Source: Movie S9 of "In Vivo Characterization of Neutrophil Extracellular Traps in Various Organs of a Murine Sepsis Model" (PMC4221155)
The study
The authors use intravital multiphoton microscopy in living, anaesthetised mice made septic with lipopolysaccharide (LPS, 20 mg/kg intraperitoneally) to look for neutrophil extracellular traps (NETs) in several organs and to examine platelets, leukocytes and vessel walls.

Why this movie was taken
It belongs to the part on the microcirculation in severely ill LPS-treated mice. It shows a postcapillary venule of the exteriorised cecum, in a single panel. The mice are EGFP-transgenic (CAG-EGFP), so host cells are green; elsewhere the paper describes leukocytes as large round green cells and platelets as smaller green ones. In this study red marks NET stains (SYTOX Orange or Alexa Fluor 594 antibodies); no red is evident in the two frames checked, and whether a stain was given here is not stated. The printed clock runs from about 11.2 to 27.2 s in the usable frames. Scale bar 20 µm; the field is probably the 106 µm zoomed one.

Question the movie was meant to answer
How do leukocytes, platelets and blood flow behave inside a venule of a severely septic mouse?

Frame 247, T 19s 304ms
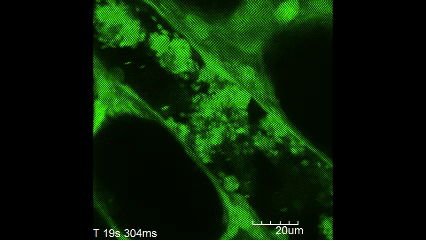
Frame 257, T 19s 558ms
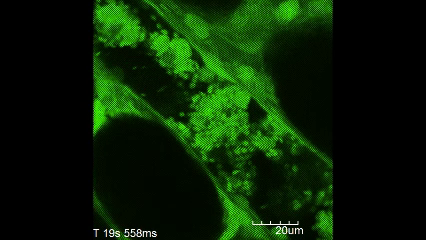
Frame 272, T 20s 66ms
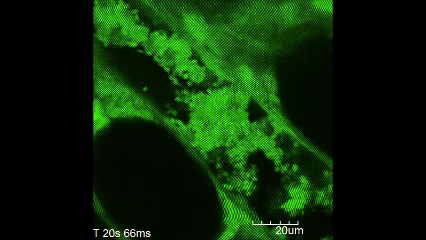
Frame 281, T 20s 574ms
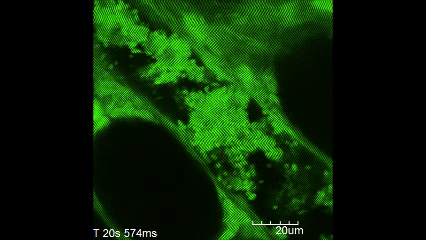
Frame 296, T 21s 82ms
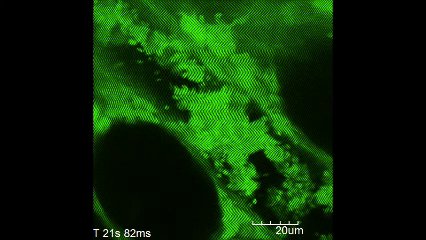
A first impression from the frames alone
The supposed embolus occupies nearly the same site as the later loose platelet field. Seen: the compact mass at 20.1 s, the haze at 20.3-20.6 s and the loose platelet field from 20.8 s overlap to within a few micrometres. The notes treat the mass as having moved on or broken up and the field as already present. Inference: three accounts compete. An embolus may have stopped briefly and loosened into held platelets; one standing aggregate may have been sampled at different depths; or a passing mass and a separate field may coincide. The first would be direct loosening of an aggregate within a second. The second would remove the main evidence for embolization.

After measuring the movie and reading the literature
Brief clump over a mostly separate platelet field
In one venule of one septic mouse, a compact clump showed up in a single image and was not a fixed body seen at another focus, while the loose platelets later seen there come and go with focal depth, although it remains open whether the clump changed them where it lay.

What speaks against my reading comes first. If the loose platelets under the clump were there all along, the same dots should be visible in its footprint before and after. They are not shown to be: 0 of 2, 0 of 5 and 2 of 5 recur, no better than chance maxima. Numbers are small and depth differs slightly, but a control aggregate over the same images kept 6-7 of 13. The deepest planes were not imaged before 20.83 s, so a deposit there cannot be tested at all.

The observation is real. In one of 63 native images (20.07 s) a compact clump lies where a loose platelet field is seen from 20.83 to 21.84 s. Site brightness goes 41, 119, 44, 42 and then 83-97.

Focus changes during these seconds, so fixed tissue served as a depth gauge. Four gauges put the clump image and the next two at one depth, and tissue on the same scan lines matches at r 0.99 without shift. The clump is absent in both following images. It was therefore in the plane only briefly, and is not one standing body sampled at several depths. This is one clump in one venule.

The loose field follows depth. It is bright in five of five deep images and fades on return. In the clump's footprint, the image before was at least as bright as images after it at matched depth, by all four gauges (42.8 against 32-39 at 19.81 s). Beside the footprint, 5 of 5 and 5 of 9 dots persisted. So a standing layer existed around the site and some green material within it, and no added material is measured. I put a separate standing layer at about 65%, and a clump that left or rearranged platelets at about 25%.

Seen: brief presence, depth dependence, no gain. Untested: where the clump went, whether it stopped, what it is made of, and which way blood flowed. A second large one-image body at 20.57 s looks streaked, which fits moving bodies, but the two cannot be joined and the first shows no streaking. None above 100 um2 was found in three other movies; a fourth, S1, was not calibrated.

The source paper describes occlusion by aggregates and to-and-fro flow, and its Figures 5, 6 and S4 show aggregates but no release. Aggregates sloughing off after LPS in liver and brain venules are already reported in PMC3176312. What remains is a correction to how this movie should be read, with little new biology.

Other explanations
1) Clump stopped briefly and left or rearranged platelets in its footprint (about 25%). For: same site; footprint dots before and after not shown to match; no scan shear in the clump; deep planes not imaged before. Against: no brightness gain at matched depth by any of 4 gauges; 0.25 s later the footprint reads 44.3 and 42.8 against 43-46 expected from later images at that depth. That last comparison uses images after the clump, so it shows stability after it, not absence of deposit. 2) One standing aggregate sampled at different depths (about 4%). Against: 2 of 2 following images at the same depth lack it. A focus shift confined to that part of the lumen is not excluded, but the nearby loose aggregate matches (11/13 dots, 20.32 to 20.57 s) and in the clump image itself r is 0.95. 3) Other, including encoding or display artefact (about 6%): repeats were collapsed to native images. Passing on versus swinging back with to-and-fro flow cannot be told apart.

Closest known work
PMC3176312 (opened): after LPS, platelet aggregates in mouse liver and brain postcapillary venules are dynamic, unstable and slough off into the circulation. Same: endotoxin, large aggregates, free pieces. Different: platelet labels, release watched directly, not cecum. Left as new here: only one clump in one cecal venule, without release seen. PMC2853564 (opened): emboli from ruptured carotid plaques with P2Y12 block. PMC4221155 (source, opened). PMC6131186, PMC3401143 (listing only): microvascular thrombosis in septic or endotoxemic mice.

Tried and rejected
My first dot test (5 of 6 dots recur) used a box larger than the clump; restricted to the footprint it failed, so I withdrew the claim that dots at the clump site predate it. Streak slant for flow direction was weak (71 streaks, 77% one way, median correlation -0.12; upper lumen 67%; a first, unmasked version gave 52%). Structure tensor for motion of the 20.07 s clump: no difference from standing texture. Joining the 20.07 and 20.57 s bodies into one embolus: no intermediate position, rejected. Depth gauges disagree by up to 0.2 at 19.56 s (0.24-0.46), so ranges are given.

